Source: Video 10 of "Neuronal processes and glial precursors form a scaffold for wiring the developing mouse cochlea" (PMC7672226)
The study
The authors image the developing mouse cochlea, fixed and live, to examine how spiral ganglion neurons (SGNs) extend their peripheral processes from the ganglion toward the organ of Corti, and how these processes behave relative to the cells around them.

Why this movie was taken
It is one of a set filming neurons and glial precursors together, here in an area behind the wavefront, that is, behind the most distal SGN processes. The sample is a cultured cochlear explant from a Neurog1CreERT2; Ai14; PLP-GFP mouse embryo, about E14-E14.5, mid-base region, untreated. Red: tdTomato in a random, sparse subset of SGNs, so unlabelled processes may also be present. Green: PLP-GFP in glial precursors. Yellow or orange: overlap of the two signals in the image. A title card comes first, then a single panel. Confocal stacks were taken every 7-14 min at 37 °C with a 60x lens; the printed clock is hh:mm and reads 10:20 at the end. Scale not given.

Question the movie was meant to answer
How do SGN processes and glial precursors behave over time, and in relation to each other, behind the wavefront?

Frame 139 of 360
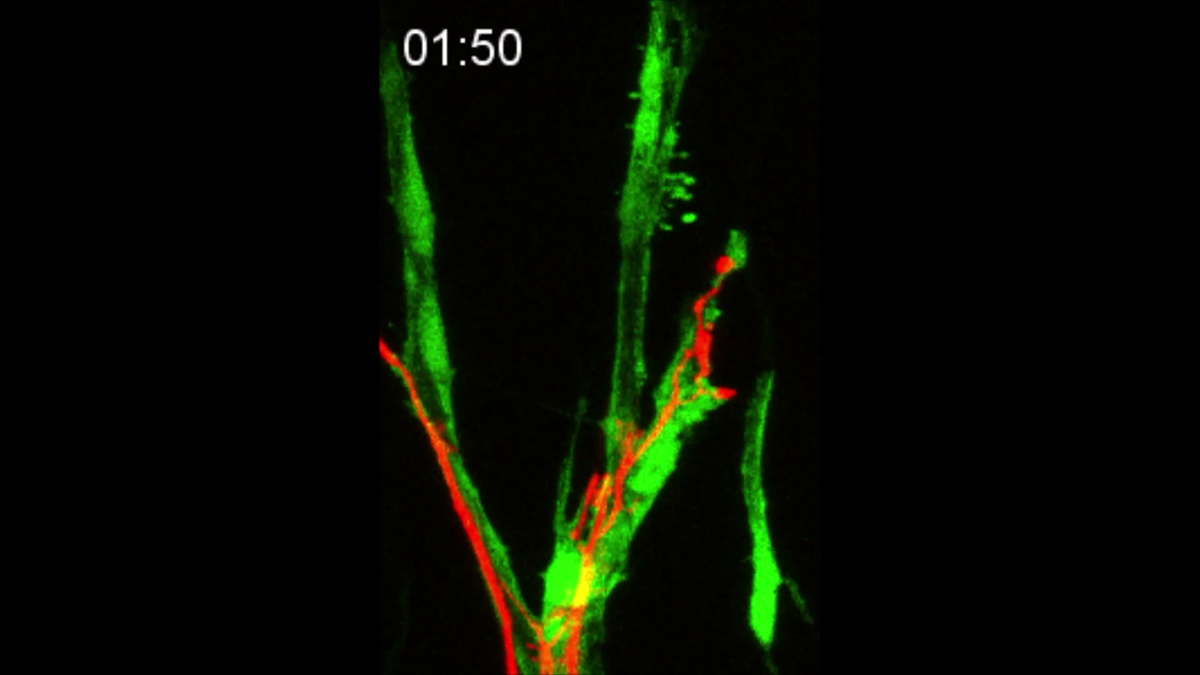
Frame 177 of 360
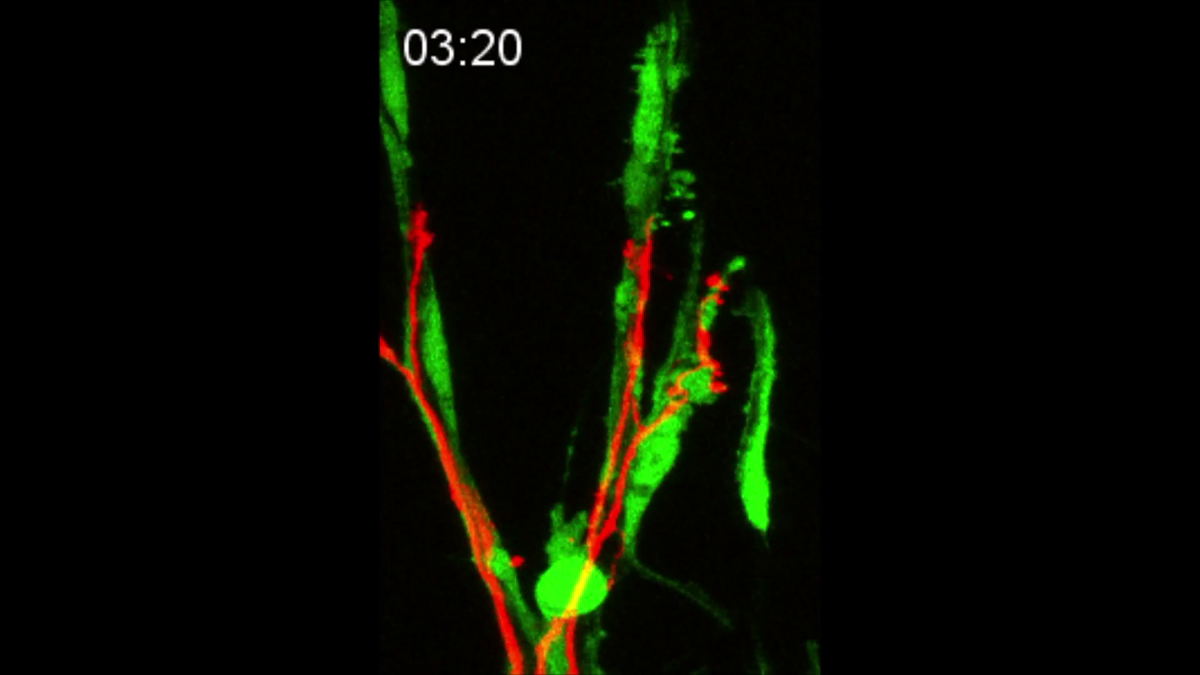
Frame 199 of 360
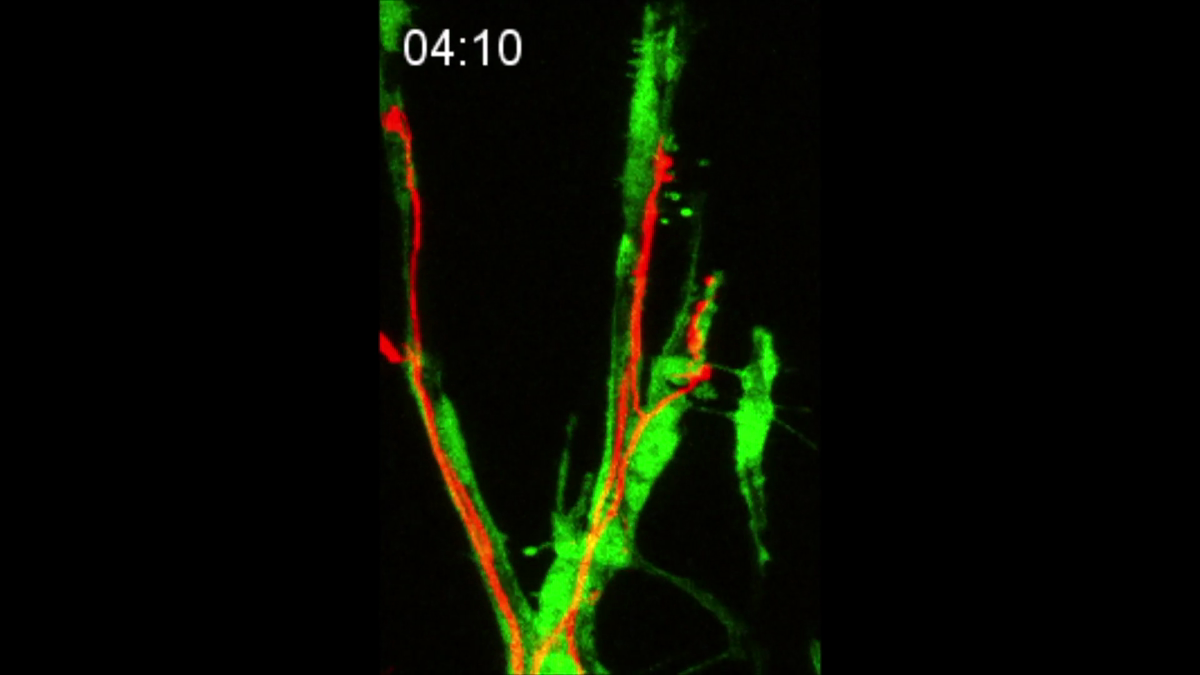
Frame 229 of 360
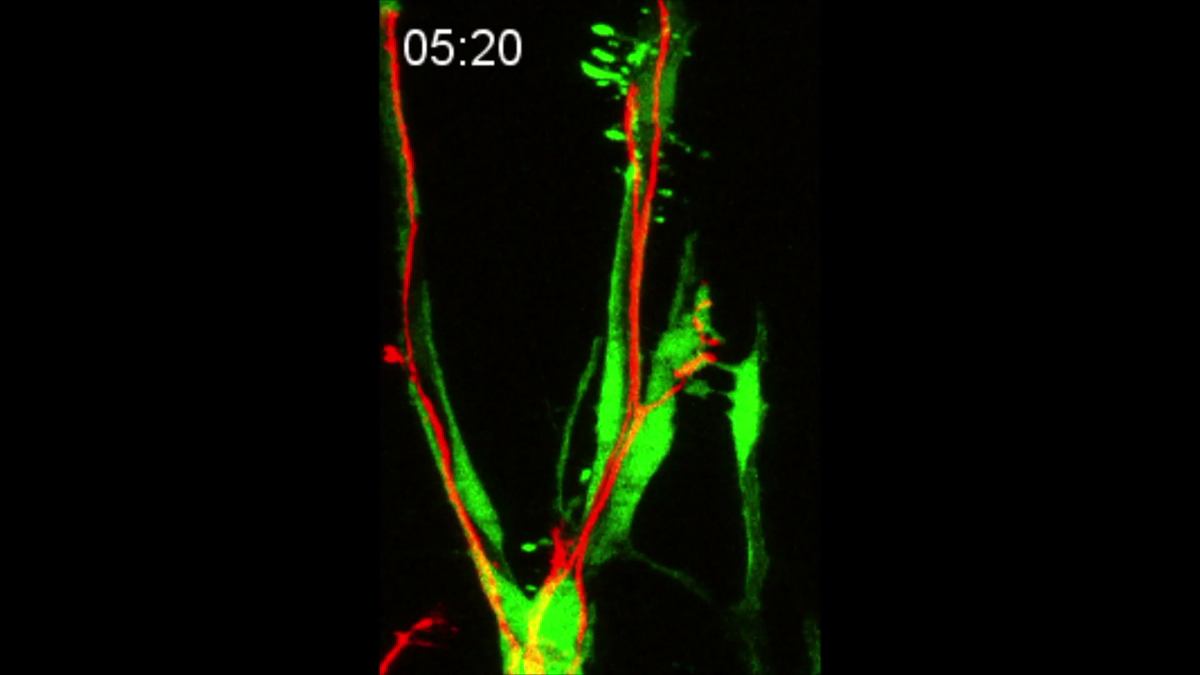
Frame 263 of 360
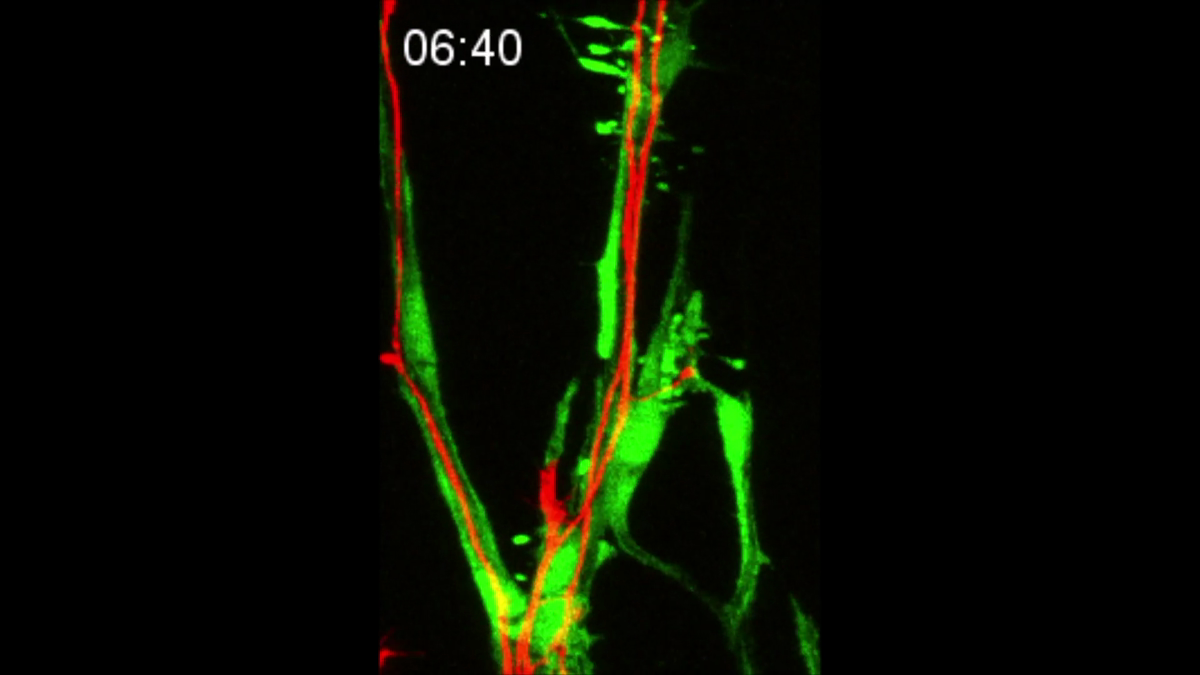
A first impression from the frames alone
Growth-cone redirection near glial mitotic rounding. The tip that touched the rear of the left glial precursor at 00:00 has left it and veers sideways by 00:20-00:40, just as that cell rounds up. At 05:30-05:50 another glial cell rounds at the fork while the adjacent growth cone swings into open space, and it later settles on a lone glial process. Near the 03:20 rounding, a short side-branching neurite had already withdrawn by about 03:00. Shafts crossing the rounded cells stay intact. Rounding cells generally reduce spread adhesions, so mitosis might briefly remove a foothold for growth cones while sparing consolidated shafts, making local proliferation a source of routing noise. The order is not consistent: the 05:20 cone was already splayed before rounding was obvious. With three cases, coincidence is plausible.

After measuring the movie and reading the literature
Nerve tips turning beside dividing glial cells
Three glial precursors divide in this movie while nearby nerve tips turn or withdraw, but the order differs in each of the three, similar turns occur beside non-dividing cells, and small timing tests find no excess over chance.

Turning caused by glial division is not supported here, and its cause cannot be tested in these files: there are three divisions in one movie, no block of mitosis, and no division recognised in the four sister movies opened.

All three named cells do round up and divide, at about 00:10-00:50, 02:50-03:30 and 05:20-06:00. Nearby tips do move. The tip change starts before rounding in one of three, within the same 10-minute step in two, and clearly afterwards in none.

On the left strand, the cell shortens from an aspect ratio of 2.7 to 1.4 while the cone moves left to the edge of the field. A gap of 12 pixels opens at 00:20, in favour of lost contact. By 00:30 the shaft lies against the rounded flank again and later against a daughter. The sideways course lasts for hours. One later neurite takes the straight path along a daughter. Steering around a swollen cell fits as well as losing a foothold.

Behind the fork, the original branch drops 60-70 minutes before the cell's area jumps. A separate small probe shrinks from 02:30, although its largest loss falls in the rounding step.

At the fork, the cone leaves the cell's top as that cell condenses. Green signal ahead had been falling since 04:30, which argues against rounding as the trigger; it is lowest during rounding and recovers from cleavage, which argues for it.

Timing tests find no excess. Three of 11 adjacent events fall in division windows against 2.6 expected, and wider windows do not change that. Red turnover ahead of each cell, measured without hand scoring, is unexceptional in all three windows. The power check shows that only a dominant effect would be caught: 35% detection if half the events were tied to division, 75% if 70% were.

Turns without division are easy to find: all four sister movies contain them. In Movie 11 a cone swings off its strand beside a glial cell that keeps its nucleolus-like spots and does not divide.

The paper reports tips retracting after glial processes retract. Fig. 5f shows the first cell's daughters and the second cell rounding without comment. A review describes growth cones that stay attached to olfactory ensheathing cells as these retract to divide.

Seen: three divisions, the tip movements, intact shafts and inconsistent order. Inferred: exploration on a changing glial surface, plus coincidence. A modest effect, or an effect in the left-strand case alone, is not excluded.

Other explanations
1. Rounding removes a foothold and redirects the cone (about 12%). For: timing in 2 of 3 cases (A, C), the gap at 00:20 in A, and the GFP minimum in C. Against: B's main withdrawal is 60-70 min early; C's glial cover was falling 40-50 min before rounding; A's shaft lies against the flank again and keeps its new course for hours; no excess over chance. Mechanism untested.
2. Projection, sparse labelling or cropping makes the turn look like a move into open space (about 8% as the main cause). For: 50-100 um stacks in 2-5 um steps shown as one plane (Methods); unlabelled neurites likely; green is near zero under saturated red at some time points (2-6 grey levels); A leaves the field. Against: turns persist over frames.
3. Drift, bleaching or repeated frames: not a good explanation. Held frames were removed, and neighbouring structures do not move with the turns.

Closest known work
PMC7672226 (source, opened): same system; tip retraction after glial process retraction, straighter growth on glia. It does not discuss division.
PMC7076157 (review, relevant passage opened): growth cones stay attached to olfactory ensheathing cells, follow them even when the cell retracts to divide, and remain on one daughter. Same: growth cone beside a dividing peripheral glial cell. Differs: another glial type, and contact is kept. Its reference list includes Van den Pol and Santarelli 2003, not opened.
PMC3241675 (opened by keyword): blocking Schwann cell division to test glial migration on axons, not growth-cone turning.
PMC3445819 and PMC3981815: titles and openings only.
Left as new: only the description of these three divisions beside SGN tips.

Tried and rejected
Automatic tip tracking for C and Movie 11 failed where regions merged with the strand or the cone left the region; image sheets were used instead. A possible left-strand division at 07:20-07:50 shows a dark line but no rounding and was not counted. Movie 7 cells at 03:15-04:15 rearrange without clear cleavage, and 03:45 is a dim or partial frame, so a division there is not fully excluded. Movie 7 was viewed at every second time point elsewhere. The Movie 11 bright cell was checked as a hidden mitosis and rejected. Raw red turnover is biased by the growing number of neurites late in the movie, so the normalised version is also given.

